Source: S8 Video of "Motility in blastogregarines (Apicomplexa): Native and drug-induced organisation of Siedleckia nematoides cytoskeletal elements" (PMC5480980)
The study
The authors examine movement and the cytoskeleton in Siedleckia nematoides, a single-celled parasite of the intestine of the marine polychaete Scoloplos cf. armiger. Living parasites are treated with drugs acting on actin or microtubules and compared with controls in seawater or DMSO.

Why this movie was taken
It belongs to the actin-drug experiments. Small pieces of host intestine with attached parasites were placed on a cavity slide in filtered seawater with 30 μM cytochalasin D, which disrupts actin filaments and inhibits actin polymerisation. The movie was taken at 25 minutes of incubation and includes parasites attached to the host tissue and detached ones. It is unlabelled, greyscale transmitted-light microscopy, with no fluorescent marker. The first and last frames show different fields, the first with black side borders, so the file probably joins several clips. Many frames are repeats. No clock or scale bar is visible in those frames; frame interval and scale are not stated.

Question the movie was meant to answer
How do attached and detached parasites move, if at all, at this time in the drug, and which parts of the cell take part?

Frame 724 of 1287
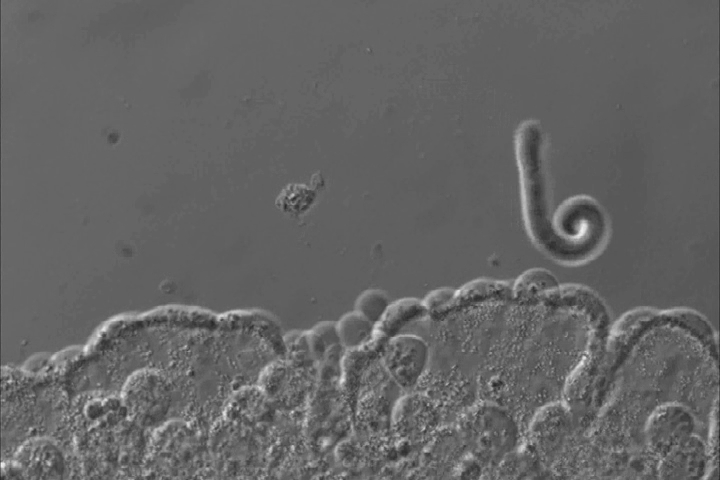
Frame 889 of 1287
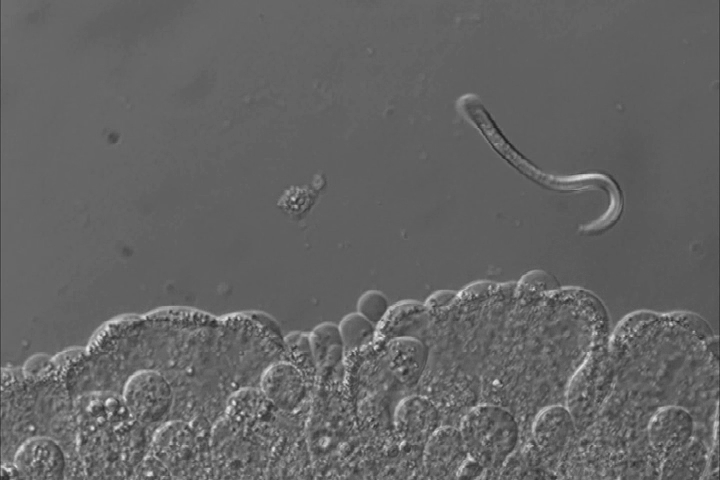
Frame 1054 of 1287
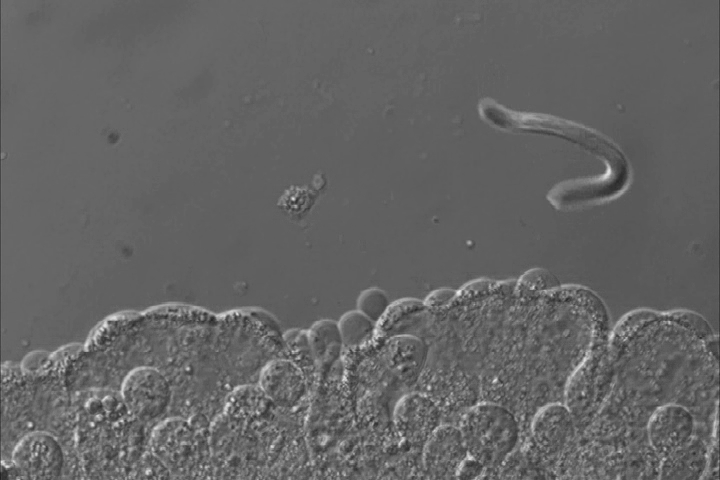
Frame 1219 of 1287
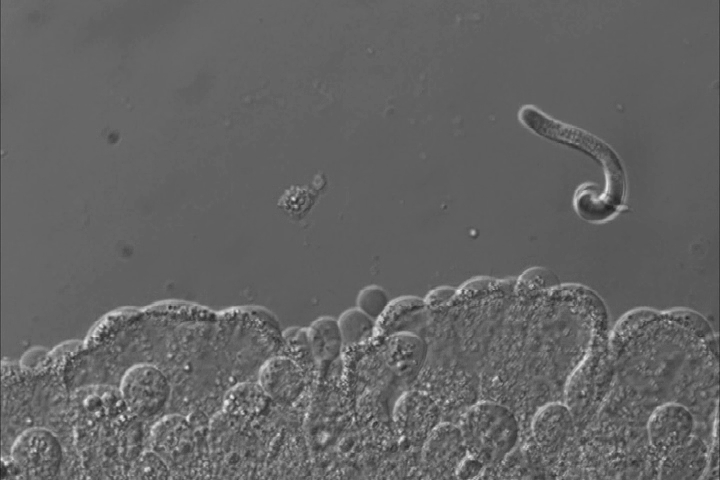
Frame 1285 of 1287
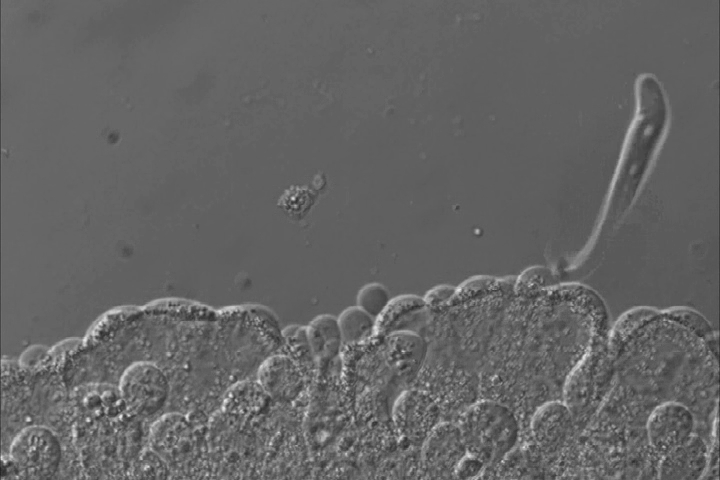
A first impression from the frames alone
A bend seems to run into the tapered end, become the coil, then run back out with the same sense, like a reflected wave. A bend of one sense lies nearer mid-body (844), sits closer to the tapered tip as a hook (881-889), and becomes a closed coil at that tip (918-954). The coil opens to a tip hook of the same sense (991), which then lies farther from the tip (1028) and becomes a hairpin (1054-1064). The notes treat these as separate cycles with opposite travel. Read together, one bend may have reversed direction at the tip around frames 954-991. Inference: the switching signal or flank sliding may not be one-way, and the tip may act as a turning point. An anchored front could not show this because its base is held in the cleft.

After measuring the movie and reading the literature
Bend seeming to bounce is probably two bends
In one drug-treated, detached worm-like parasite, a bend that seems to run into the front tip and bounce back is better read as one bend that spreads backward and opens out, followed by a new bend at the tip that happens to curve the same way on screen, which an untreated cell also does often.

What speaks against my reading comes first. Body roll cannot be measured in this single-view movie. No frame of the drugged cell shows two same-sign bends clearly apart. The first part of the sequence (859-889) does not look like anything I can match in the control.

The detached Siedleckia does pass through the shapes listed: mid-body bend, hook at the tapered (apical) end, coil, tip hook, hairpin, all turning the same way on screen. This is one event in one cell. The claim was that one bend ran into the tip, turned round near 954-991 and came back.

Traced midlines do not show that V. In 844-859 the bend peak stays at 0.44-0.47 of body length from the tip while the front curls. The rear then straightens in smeared frames, leaving a hook by 889. From 889 to 946 the coil's rear edge moves backward, from 0.38 to 0.73. So spread away from the tip starts well before the supposed turning point. Between 961 and 979 the coil is lost in a few smeared images, the projected cell shortens from about 250 to about 200 pixels and the tip brightens. A tip hook then travels rearward until 1087.

The seawater cell in S2 supplies the missing comparison. Of 16 successive bends shown, 6 followed a bend of the same screen sense: the old bend opened at mid-body and a separate hook started at the tip (counted by eye). In one of them, curvature values confirm two bends with a nearly straight stretch between. When S2 is averaged over six-frame windows, to mimic this movie, the swap takes one or two smeared images and then a tip hook stands on a straightened body, much like 967-979. S8's true frame rate is unknown, so this match is approximate.

I therefore read the apparent bounce as a rearward-spreading coil that opens, followed by a new tip bend (about 70%). The main rival is that the coil unrolled and its remnant became the next bend; that also needs no reflection. A true bounce is about 5%. Which flank bends, what triggers the swap and whether the drug matters are untested.

The earlier step remains open. At 787-889 a mid-body bend precedes curling of the tip, and brief recruitment toward the tip is possible. The authors already state that waves start at the front and move back; none of Figs 1, 6, 7, 8 or Table 3 plots bend direction. Nearest outside cases are anterior coiling in Selenidium and wave-direction switching in Leishmania flagella.

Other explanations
1. True reflection of one bend at the tip, about 5%. For: same screen sense, a right bend at the tip in every traced frame from 865 to 1036. Against: the coil edge moves rearward from 889, long before 954; a control cell gives the same look with two bends.
2. The coil simply unrolls from its rear and its tip remnant becomes the next outward bend, about 20%. For: no frame shows a straight tip between 955 and 991; the hook at 979 keeps the sense. Against: the coil had been growing, and most of its turn is lost in three to four smeared images. It needs no reflection.
3. Other or untraceable out-of-plane motion, about 5%.
Separate question, first reset (787-889): a mid-body bend drawn or recruited toward the tip before a new outward cycle, about 15%. For: order of appearance (mid 787-811, tip 844-865), front curve continuous. Against: peak fixed at 0.44-0.47 during 844-859; the shift is in smeared 865-883; narrow profile, so another bending plane may be seen.
Repeated or spliced frames are excluded as a cause: the only large jump from 556 on is at 559/562.

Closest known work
PMC5480980 (opened): nearest; same movie, states proximal-to-distal waves and twisting. Left as new: only the count that 6 of 16 successions in its S2 cell keep the same screen sense, a descriptive detail.
PMC5669490 (opened in passages): Selenidium archigregarines coil and uncoil quickly, with some helical twisting, and the anterior end is always the centre of the spiral. Same front coil; no wave direction measured.
PMC5110981 (opened in passages): Leishmania flagella switch between tip-to-base and base-to-tip waves under cAMP. A real direction switch, but in an axoneme and as a change of waveform, not a bounce.
PMC7595685, PMC9536576, PMC6398456: abstracts only.

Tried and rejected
Automatic skeletons alone fail on coils. Curvature-weighted centroids suggest a smooth in-and-out path because the coil's tip curvature dominates; edges were used instead. Width as a measure of roll: the tail is already 24-26 px by 934-952, so the change does not coincide with the second reset, and my first version overstated this. Whole-cell area and mean width in S2 do not separate same-sign from alternating successions. S2 skeletons fail on folded shapes and some far-rear traces leave the cell, so signs were counted by eye. My earlier claim that both resets match the control was dropped: only the second does. Search for roll-induced apparent reversal: nothing relevant.

